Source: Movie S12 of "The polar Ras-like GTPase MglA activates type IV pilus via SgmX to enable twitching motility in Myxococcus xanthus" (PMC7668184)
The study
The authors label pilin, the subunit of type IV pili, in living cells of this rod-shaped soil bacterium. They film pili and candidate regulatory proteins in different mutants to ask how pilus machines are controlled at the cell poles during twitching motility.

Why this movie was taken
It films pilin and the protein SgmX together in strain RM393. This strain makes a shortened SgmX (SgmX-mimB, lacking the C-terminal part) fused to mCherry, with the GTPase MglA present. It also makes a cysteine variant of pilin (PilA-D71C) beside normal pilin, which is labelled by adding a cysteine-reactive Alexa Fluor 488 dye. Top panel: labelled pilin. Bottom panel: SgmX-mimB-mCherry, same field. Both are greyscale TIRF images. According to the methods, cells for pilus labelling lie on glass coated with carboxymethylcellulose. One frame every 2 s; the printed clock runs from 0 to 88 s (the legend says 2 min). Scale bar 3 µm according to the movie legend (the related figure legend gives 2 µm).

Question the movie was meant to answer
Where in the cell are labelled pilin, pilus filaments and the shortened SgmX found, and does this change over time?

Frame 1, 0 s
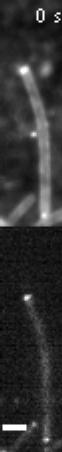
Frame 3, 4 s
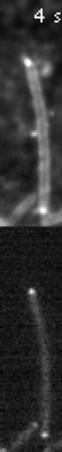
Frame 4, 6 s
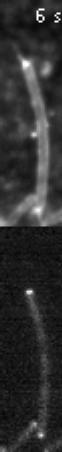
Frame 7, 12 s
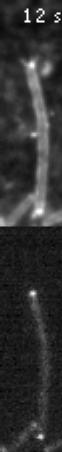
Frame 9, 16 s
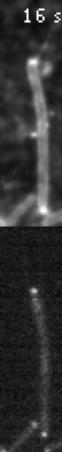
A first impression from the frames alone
The neighbour's pole carries a truncated-SgmX cluster but no pilin focus. The neighbour's near tip shows a distinct SgmX-mimB cluster in most frames (clearest at frames 1-9, 22-24 and 45), at times similar in strength to the filmed cell's rear cluster (frame 4). In the pilin panel its envelope is clearly labelled, yet the tip stays about as bright as its own body, with no compact focus and no definite filament. This same-field counterexample suggests an SgmX cluster lacking the C-terminal part is not enough to concentrate pilin at a pole. Inference: a second condition (machine state, SgmX dose, cell age, contact) may gate assembly, and earlier notes did not use this pole. The neighbour's other end is cut off or overlapped at the edge of the field, so it is unknown whether that cell is one-sided for pilin.

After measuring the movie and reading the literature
Weak truncated-SgmX cluster without a pilin focus
A neighbouring bacterium has a small cluster of a shortened pilus-activating protein at its tip but no detectable concentration of pilus subunit there. Two of six comparable poles in a second movie look the same, but whether the cause is too little activator or a missing second factor is untested.

What cannot be tested here comes first: no marker of PilB or PilQ was imaged, the movies are processed 8-bit crops, and the neighbour's other end is unusable. The cause of what follows is therefore open.

Myxococcus extends pili mainly from the leading pole, where SgmX activates the machines. In this strain SgmX lacks the C-terminal domain that MglA binds and often sits at both poles; the paper says this correlates with pilus activity at both. The first reader pointed to a neighbouring cell whose near tip has the SgmX cluster but no pilin focus.

The observation holds for that one pole. With the cells apart (16 frames) the tip-to-body ratio is 1.85 for SgmX and 0.99 for pilin. The filmed cell gives 2.93 and 1.45 at its rear, 3.55 and 1.56 at its front. Pilin is flat to the tip, so the tip is unlikely to be lifted away, and a synthetic focus like the rear one would have been detected; a weak one might not. But the cluster is weaker than described: about two thirds of the rear peak and half its excess, approaching it mainly when the rear dims.

In Movie S13, 2 of 6 SgmX-positive poles also have pilin no higher than 1.03. In all, 3 of 9 SgmX-positive poles in the two movies lack a focus. So the literal claim, that a cluster of some size need not bring a pilin pool, is partly supported, with S13's lower pilin contrast as a caution.

Is it simply dose? Across the 9 poles pilin rises with SgmX (Spearman 0.80). Against this, S13 alone gives 0.43 (p = 0.40), the trend leans on the filmed cell, and only the rear pole shows co-variation in time, which weakens after detrending. The leading pole loses its focus in 4 of 45 frames with strong SgmX, and the rear in 3 frames with more SgmX than the neighbour usually has. At low SgmX the rear still averages about 1.3. I keep dose slightly ahead, 0.42 against 0.40 for a second condition or idle state, which is close to undecided.

Fig. 4E shows the neighbour without comment; Figs. 1-3 and Fig. S7 do not address it. The nearest paper I opened, PMC7519303, already shows that bipolar SgmX need not give bipolar pili: with GTP-locked MglA only 34% of cells carry pili at both poles. PMC11580455 shows polar PilB lost without SopA while SgmX stays. What is left as new is a same-pole example with truncated SgmX.

Shown: weak SgmX cluster, no detectable pilin focus. Inferred: any cause.

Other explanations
1. A second condition or a passing idle state limits pilin pooling at this pole (PilB, SopA or FrzS supply, few PilQ machines at a young pole). For: every count listed against dose; deletion mutants show other proteins act beside SgmX. Against: no marker in this strain, cell age unknown, and the neighbour lacked a focus in all separated frames, so a passing state would have to last about 88 s. 0.40.

2. A weak pilin pool is present but hidden by 8-bit display, labelling or the 20-level limit. Against: body pilin label similar to the filmed cell (97 against 113-120). 0.12.

3. Tip tilted out of the TIRF layer. Against: pilin label holds body level to the tip; body SgmX (about 43) matches the filmed cell (42-47). 0.04.

4. SgmX spot is noise or bleed-over from the rear pole. Against: present when the cells are apart, and moves with the neighbour's own tip. 0.02.

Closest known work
- PMC7519303 (opened, passages; nearest). SgmX is needed for polar PilB; core machines assemble at both poles without it. In MglA-Q82A SgmX shifts toward bipolar, yet 34% of cells have pili at both poles, 47% at one, 19% at none. Same: polar SgmX need not mean pili there. Differs: full-length SgmX, electron microscopy, separate cells, not the same pole in both channels.
- PMC7668184 (opened; source). Same movie and strain; reports the positive correlation only.
- PMC11580455 (opened, passages). Without SopA, polar PilB is lost while polar SgmX is unaffected; FrzS stimulates SgmX recruitment. It also states MglA and SgmX suffice for a low level of pili. Differs: deletion mutants, no pilin label.
- PMC10653833 (opened, passages). PilQ at new poles grows over 60-90 min after division. Differs: no SgmX or pilin.

Left as new: the same-pole, two-channel example with truncated SgmX (3 of 9 SgmX-positive poles in two movies). Searches: checks.

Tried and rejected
- Tilt or focus: judged unlikely, pilin label stays at body level to the tip.
- Missed focus: synthetic spots; only a weak one could be missed.
- Bleed from the filmed cell: contact frames excluded.
- Dose as a firm conclusion: dropped after a check (not significant in S13 alone; weaker after detrending).
- My first statement that the neighbour ranks third in SgmX was wrong: it is fourth lowest of 11 poles, second lowest of the 9 SgmX-positive.
- First axis fit at frame 1 was pulled onto the scale bar; that profile is not used and the angle was fixed in a check.
- Channel offset about 2 pixels measured and corrected.
- S13 cells C and D top poles: crossing frames left out.
- S1, S5, S8 viewed only; S8 and much of S1 are display-saturated, so no ratios were taken.

